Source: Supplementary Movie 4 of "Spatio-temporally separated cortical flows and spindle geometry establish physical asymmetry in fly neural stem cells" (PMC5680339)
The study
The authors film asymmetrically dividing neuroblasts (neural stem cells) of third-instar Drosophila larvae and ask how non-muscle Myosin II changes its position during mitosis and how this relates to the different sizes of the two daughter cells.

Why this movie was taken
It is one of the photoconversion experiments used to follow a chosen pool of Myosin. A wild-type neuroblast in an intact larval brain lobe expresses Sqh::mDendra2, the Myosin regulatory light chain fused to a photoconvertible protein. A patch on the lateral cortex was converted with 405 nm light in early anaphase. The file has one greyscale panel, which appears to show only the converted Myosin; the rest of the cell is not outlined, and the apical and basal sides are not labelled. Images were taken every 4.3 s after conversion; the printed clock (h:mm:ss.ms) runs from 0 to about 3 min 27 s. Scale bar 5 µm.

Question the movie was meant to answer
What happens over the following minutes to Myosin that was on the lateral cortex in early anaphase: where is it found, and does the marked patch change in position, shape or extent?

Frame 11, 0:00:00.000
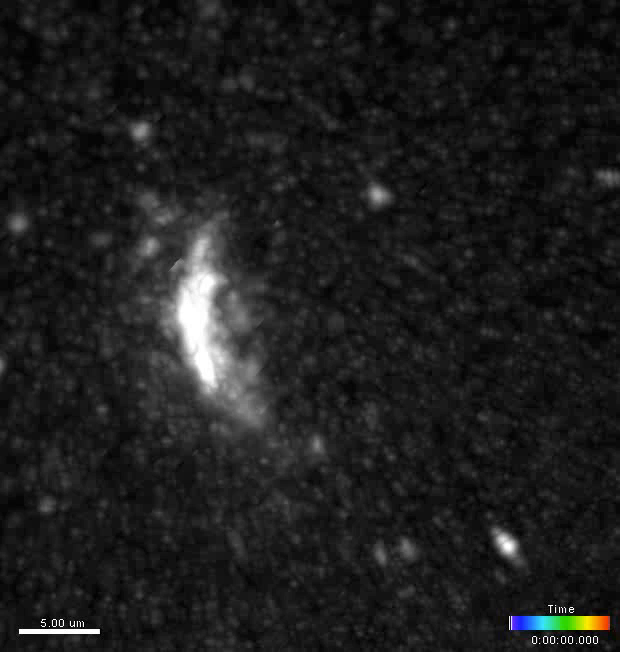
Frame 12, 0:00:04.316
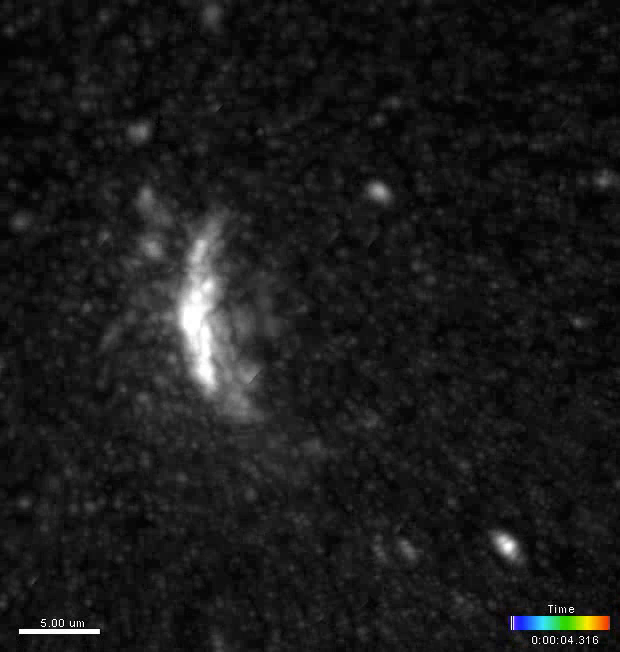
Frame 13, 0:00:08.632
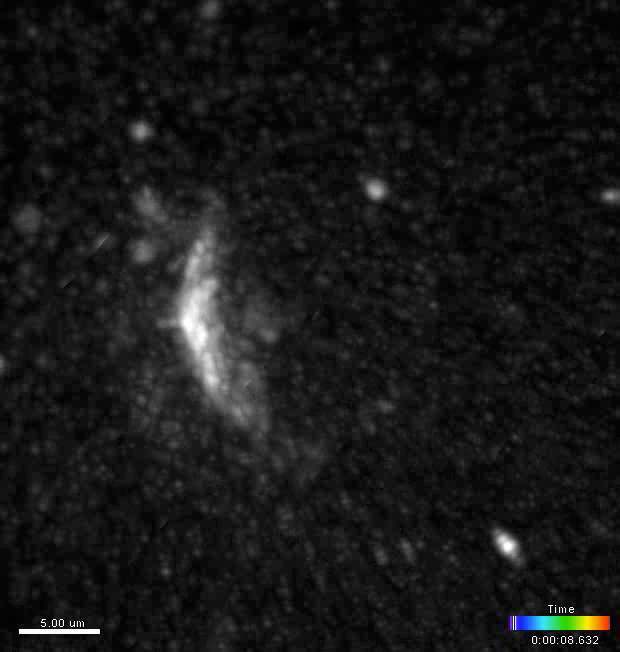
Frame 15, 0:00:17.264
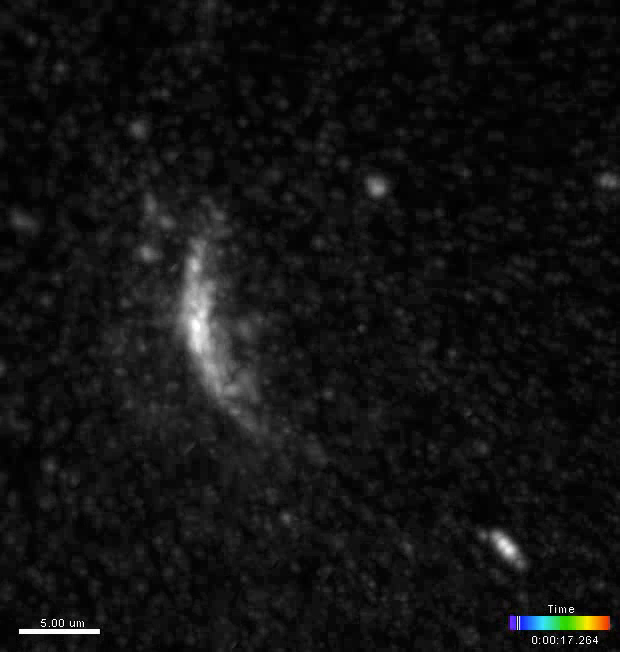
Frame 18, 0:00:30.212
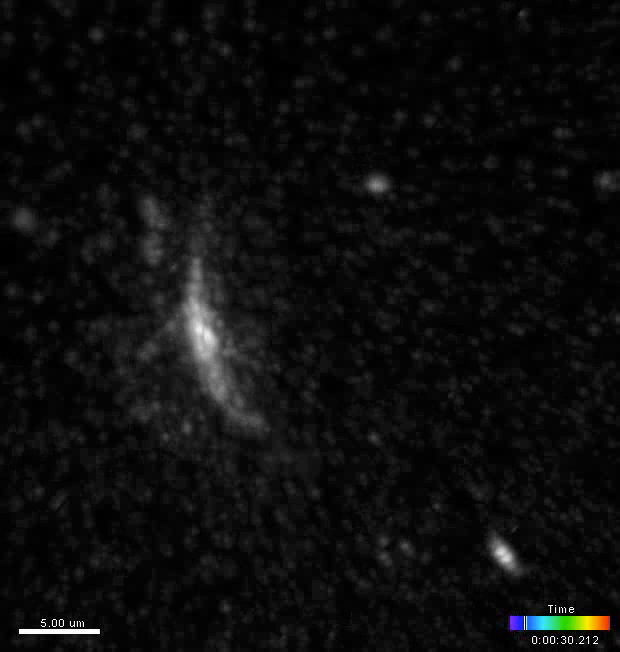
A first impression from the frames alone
Converted Myosin is lost in two phases, separated by a plateau while the pool compacts. The band dims quickly in the first 20-30 s. Its total then hardly changes from about 0:47 to 1:39 (notes: less than a tenth lost, then none) while it shortens and its peak brightens. It dims strongly again after about 2:05, just as the tip stops advancing. One constant unbinding or bleaching rate should give a smooth decay, not loss, plateau and loss. A guess is that filaments drawn together under contraction are retained better (load-dependent or cooperative binding), and that release rises when ingression ends. The first phase partly follows a field-wide fade, and the early core is saturated. The last phase could be signal leaving the imaged depth or display range.

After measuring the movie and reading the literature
Marked Myosin thins slowly, then fades faster locally
In one filmed fly neural stem cell, Myosin marked on the side dims fast, then slowly while it gathers at the furrow, then faster at the furrow late in division; the reported pause is a slow decline that small measuring windows hide, and the cause of the late fading is untested but resembles known behaviour.

What could not be tested comes first: the movie has one display-scaled panel, so bleaching, the unconverted Myosin in the same cell, depth and contractility are all uncontrolled. Everything below about the lateral patch is one cell of one.

A patch of Myosin marked on one side of a dividing fly neuroblast gathers at the furrow and fades. The first reader saw loss, a plateau, then loss, and guessed that Myosin under contraction is held more tightly and released when ingression ends.

The fast-slow-fast sequence is there; the plateau is not established. The first 30 s cannot be interpreted: the opening frames are saturated and the field fades almost in step. Between 47 and 99 s the patch shortens by about a third and its peak brightens by a fifth, yet six of eight total-type measures lose 19-34%. Only windows that follow the patch look flat, and as it shortens they capture more of it; correction restores a loss of 0.5-0.8% per second. A shorter pause after 69 s is not excluded.

From about 125 to 160 s loss quickens, concentrated at the patch. The contrast excludes zero in seven of nine measures, but not in the largest window or the half-maximum mask. For that largest window two constant rates fit nearly as well. Loss slows again after 160 s, and the tip is slowing, not stopped.

Other movies agree only in part. Converted total falls late in three of three Myosin movies, but the furrow peak falls clearly in one, Movie 3, where unconverted Myosin also leaves the furrow while its total is largely kept. In Movie 2 bleaching could explain the unconverted fall; in Movie 1 a bright remnant persists. In Fig. 2c another lateral patch is still clear at 188 s. Movie 2 holds its converted total during furrowing, but marked Myosin is re-collected from the whole cell there, so re-binding explains it as readily as retention.

The paper reports confinement and compaction, not loss. A reviewer asked for this lifetime measurement; the authors declined because mDendra2 bleaches readily. Neuroblast Myosin is known to flow out of the ring from mid-closure and then dissociate (abstract), and worm marking experiments reject simple retention in the ring.

Judgement: slow loss plus compaction, then probably the known late departure, over uncorrected bleaching. Retention under load is possible but unsupported. Raw stacks, a bleaching control and the unconverted channel would decide.

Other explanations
1. Load-dependent or cooperative retention under compaction (reader's guess), about 10%. For: slower loss in mid-phase; Movie 2 total holds at 2.0-2.15M from 69 to 148 s. Against: loss continues at 0.4-0.8 %/s; no perturbation, tension not measured.
2. Re-binding of converted Myosin from the cytoplasm, about 20% as a contributor to the slow phase. For: apically converted Myosin spreads over the cell, then concentrates at the furrow in 2 of 2 apical movies (1, 2); Movie 2 peak recovers from about 110 to 228. Against: in Movie 4 the far side is hardly labelled.
3. Bleaching at one rate, under 10% for the whole curve. Against: the late loss is local and the rate changes in most measures. For a contribution: authors call mDendra2 not very photostable; two constant rates fit the whole ROI from 17 s almost as well; Movie 2 unconverted total falls throughout.
4. Late signal leaving the z range or overlapping in the projection, about 15%. Methods: entire neuroblast scanned at 0.65 µm steps, which argues against lost focus; a maximum projection, used in Fig. 2 and presumed here, does not conserve total.
5. Display floor: an extra offset of 2-6 levels changes ROI slopes (47-100 s 0.45-0.67; 125-160 s 1.24-2.72 %/s), so rates are unreliable though the order is kept.

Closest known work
Nearest opened: PMC10238489 (opened): in fly neuroblasts Myosin flows out of the ring from mid-closure, polar enrichment peaks at about 80% ingression, and Myosin then dissociates from the cortex with nuclear envelope reassembly. Same cell type and stage as the late loss; differs in following all Myosin, not a converted pool. Left as new: at most the rate change of a converted lateral pool, in 1 cell, uncorrected for bleaching.
PMC5569077 (abstract only): original report of Myosin efflux from the ring to nascent daughter cortices.
PMC6063732 (opened): C. elegans ring; bleach-marking rejects simple retention, supports loss in proportion to perimeter plus compression-driven delivery, with very little exchange. Same question; other organism.
PMC5680339 (source, opened): compaction and one-sided confinement.

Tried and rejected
True plateau over 47-99 s: only in small moving discs; gone after capture correction or with fixed/threshold masks. Single exponential, exponential plus constant, two exponentials and linear, from 47 s: all worse than three rates; from 17 s two exponentials nearly equal three rates for the ROI only. Static particle as bleach control: too noisy, possibly another fluorophore. Gap43 as bleach guide: converted mEos loses about 10% in Movie 5 (29-144 s) and about 30% in Movie 6 (42-189 s), smoothly; but other protein and settings. Fig. 2c intensities: file not available to scripts. First read a wrong PMC number, discarded. Cell masks in Movies 2-3 fluctuate, so totals are approximate; Movie 2 peaks at 40 and 238 s coincide with mask jumps, probably a neighbouring bright particle. An earlier wording that unconverted Myosin leaves the furrow in both Movies 2 and 3 was narrowed to Movie 3, because Movie 2 can be bleaching.

